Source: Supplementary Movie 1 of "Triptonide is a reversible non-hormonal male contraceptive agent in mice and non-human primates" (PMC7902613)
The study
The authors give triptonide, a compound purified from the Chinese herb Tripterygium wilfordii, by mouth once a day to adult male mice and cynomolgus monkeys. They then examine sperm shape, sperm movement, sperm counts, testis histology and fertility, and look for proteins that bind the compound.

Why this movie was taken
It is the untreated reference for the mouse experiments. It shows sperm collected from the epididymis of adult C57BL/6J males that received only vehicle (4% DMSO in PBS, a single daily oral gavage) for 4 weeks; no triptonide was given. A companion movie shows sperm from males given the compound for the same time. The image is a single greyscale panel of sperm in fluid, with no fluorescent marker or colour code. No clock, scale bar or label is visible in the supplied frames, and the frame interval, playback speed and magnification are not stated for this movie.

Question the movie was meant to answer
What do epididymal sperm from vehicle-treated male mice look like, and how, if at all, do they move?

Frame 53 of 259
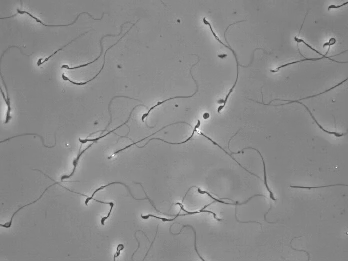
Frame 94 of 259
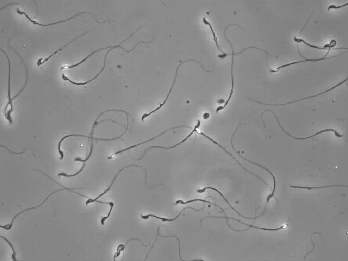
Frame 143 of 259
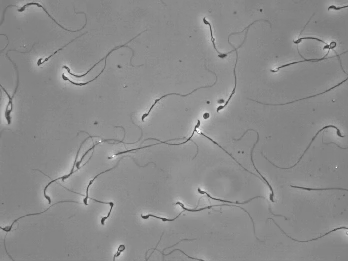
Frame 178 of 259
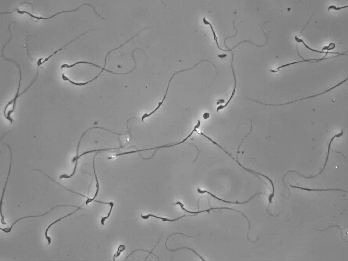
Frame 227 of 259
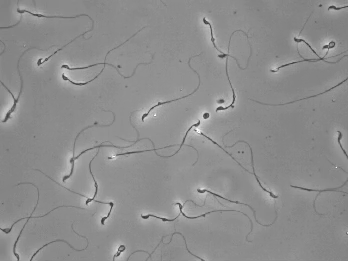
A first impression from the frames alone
The swimmer that never visibly rolls curves, while the rolling swimmer runs nearly straight. Frames: the left-centre swimmer shows a dark, face-on hooked head in every sampled frame from 67 to 170. Its deep midpiece bends are nearly all on one side (94, 118, 143, 163), and the opposite stroke mostly only straightens it. Its heading swings from leftward (67-89) to downward (118-141), counter-clockwise as viewed. The lower-centre swimmer's head alternates between bright/narrow and dark/hooked (67, 94, 126, 133), and it keeps an almost constant heading. Established: rolling averages out beat asymmetry and straightens sperm paths. Inference: two control cells in one field appear to show both regimes, so path shape here may be set by rolling as much as by motor vigour. That matters when vehicle and treated tracks are compared. Only two cells support this, and contacts with neighbours could also steer the first one.

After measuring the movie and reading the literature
Sperm rolling and path shape: a known link
One untreated mouse sperm that keeps the same face to the camera turns once and then swims nearly straight with the same lopsided beat, while a neighbour whose head flashes on every beat runs straight throughout; the link between rolling and straight swimming was published in 2014, and the six cells tracked here illustrate it only loosely.

The first reader compared two sperm in the untreated control movie: one at left that never seems to roll and curves, and one at lower centre that seems to roll and goes straight. I checked both frame by frame.

What speaks against the finding comes first. The left cell does not curve steadily. It made one turn, from leftward to downward, at about frames 80 to 120. From 118 to 190 its heading changed by only 8 degrees, although it still showed the same face and the same uneven beat. Beat by beat, its turning did not follow its bending (rank correlation -0.30, p = 0.21). That null is weak, because I had no steadily circling cell to prove the method. During the turn the cell lay across two beating, anchored sperm, and its head met the tail of a third at about frame 118. Contact is judged by eye and its role is inferred; contact before frame 80 produced no net turn.

What holds is this. The left cell keeps one face to the camera from frame 67 to 190, with no visible flip. Its midpiece bends on average to the same side in 21 of 21 beats. The lower-centre cell flashes about once per beat, has no standing bend (3 of 7 beats on that side, mean +1 degree) and runs almost perfectly straight. Whether it rolls fully or only rocks cannot be told at this resolution, and published work warns that failed rolls flash too.

Movies 10 and 11, from recovered mice, are split. Two of four tracked cells fit: they flash and run fairly straight. Two do not. One flashes yet turns by 141 degrees. The other never flips, bends to one side in 9 of 9 beats, and still runs straight. I viewed the treated movie but did not measure it, so nothing here bears on comparing treated with control paths.

My reading, at about 50%, is that beat asymmetry biases a non-rolling cell to turn and contact decides whether and when it does. Contact alone is the main rival, at about 30%. Six cells cannot decide between them.

The source paper reports only percentages of moving sperm and fertility in the passages, figures and supplements I looked at, not rolling or path shape. The principle is established: a 2014 study of the same mouse strain showed that rolling straightens averaged paths, that non-rolling cells circle, and that attachment alters swimming. Later mouse and bovine work agrees. The observation is real in outline, the interpretation holds only in part, and the idea is already known.

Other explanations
1. Contact steering alone, about 30%. For: the turn falls within contacts, is straight afterwards, and does not follow bend. Against: contact before frame 80 without a net turn; n = 1 turn.
2. Non-rolling alone sets curvature, about 10%. For: published in >50 mouse cells. Against: 2 of 2 non-flipping cells here have straight runs despite a standing bend. Only the proximal 25 px of tail was measured, so the whole-tail asymmetry could be smaller.
3. Attachment or dragging on glass, or slow changes in the far tail, about 5%. Not tested.
4. Drift, sampling or tracking artefact, about 5%. Against: registration is stable and the turn is plain in consecutive frames.
Caveat on 'rolling': head flashing can be an abortive roll; full rolls and rocking cannot be separated at 348 x 261 px.

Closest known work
Nearest: PMC4354980 (opened by passages), C57BL/6J epididymal sperm. Same: head brightness peaks once per beat, rolling makes averaged paths linear despite an asymmetric beat, non-rolling cells circle in a direction set by which cheek is down (>50 cells, no exceptions), sparse rolling gives abrupt turns, attachments alter swimming, abortive rolls flash too. Differs: high-speed imaging and clear circles there; one incomplete turn amid contacts here. What is left as new: at most two short straight runs by non-flipping cells.
PMC6023239 (opened by passages): holography of mouse sperm; a non-rolling cell circles and lacks flashes.
PMC8387022 (opened by passages): bovine sperm; rolling gives progression, non-rolling gives circles whose curvature is proportional to asymmetry.
PMC11809349 and PMC8249298: abstract openings only; same principle.

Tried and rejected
Automatic darkest-blob tracking lost the left cell (it jumped to a static particle by frame 97) and was replaced by hand anchors plus local refinement. Circle fits to short paths were dominated by beat wobble. Beat-by-beat regression of turn on bend was run and found nothing; no cell with a known steady circle was available as a positive control, so that null is weak. Movie 10 B met a cell cluster after about frame 128, so only frames 42-127 are used. Brightness above 55 was not treated as proof of rolling. The treated cell in Movie 2 was not measured. No real units, because frame interval and scale are unknown.

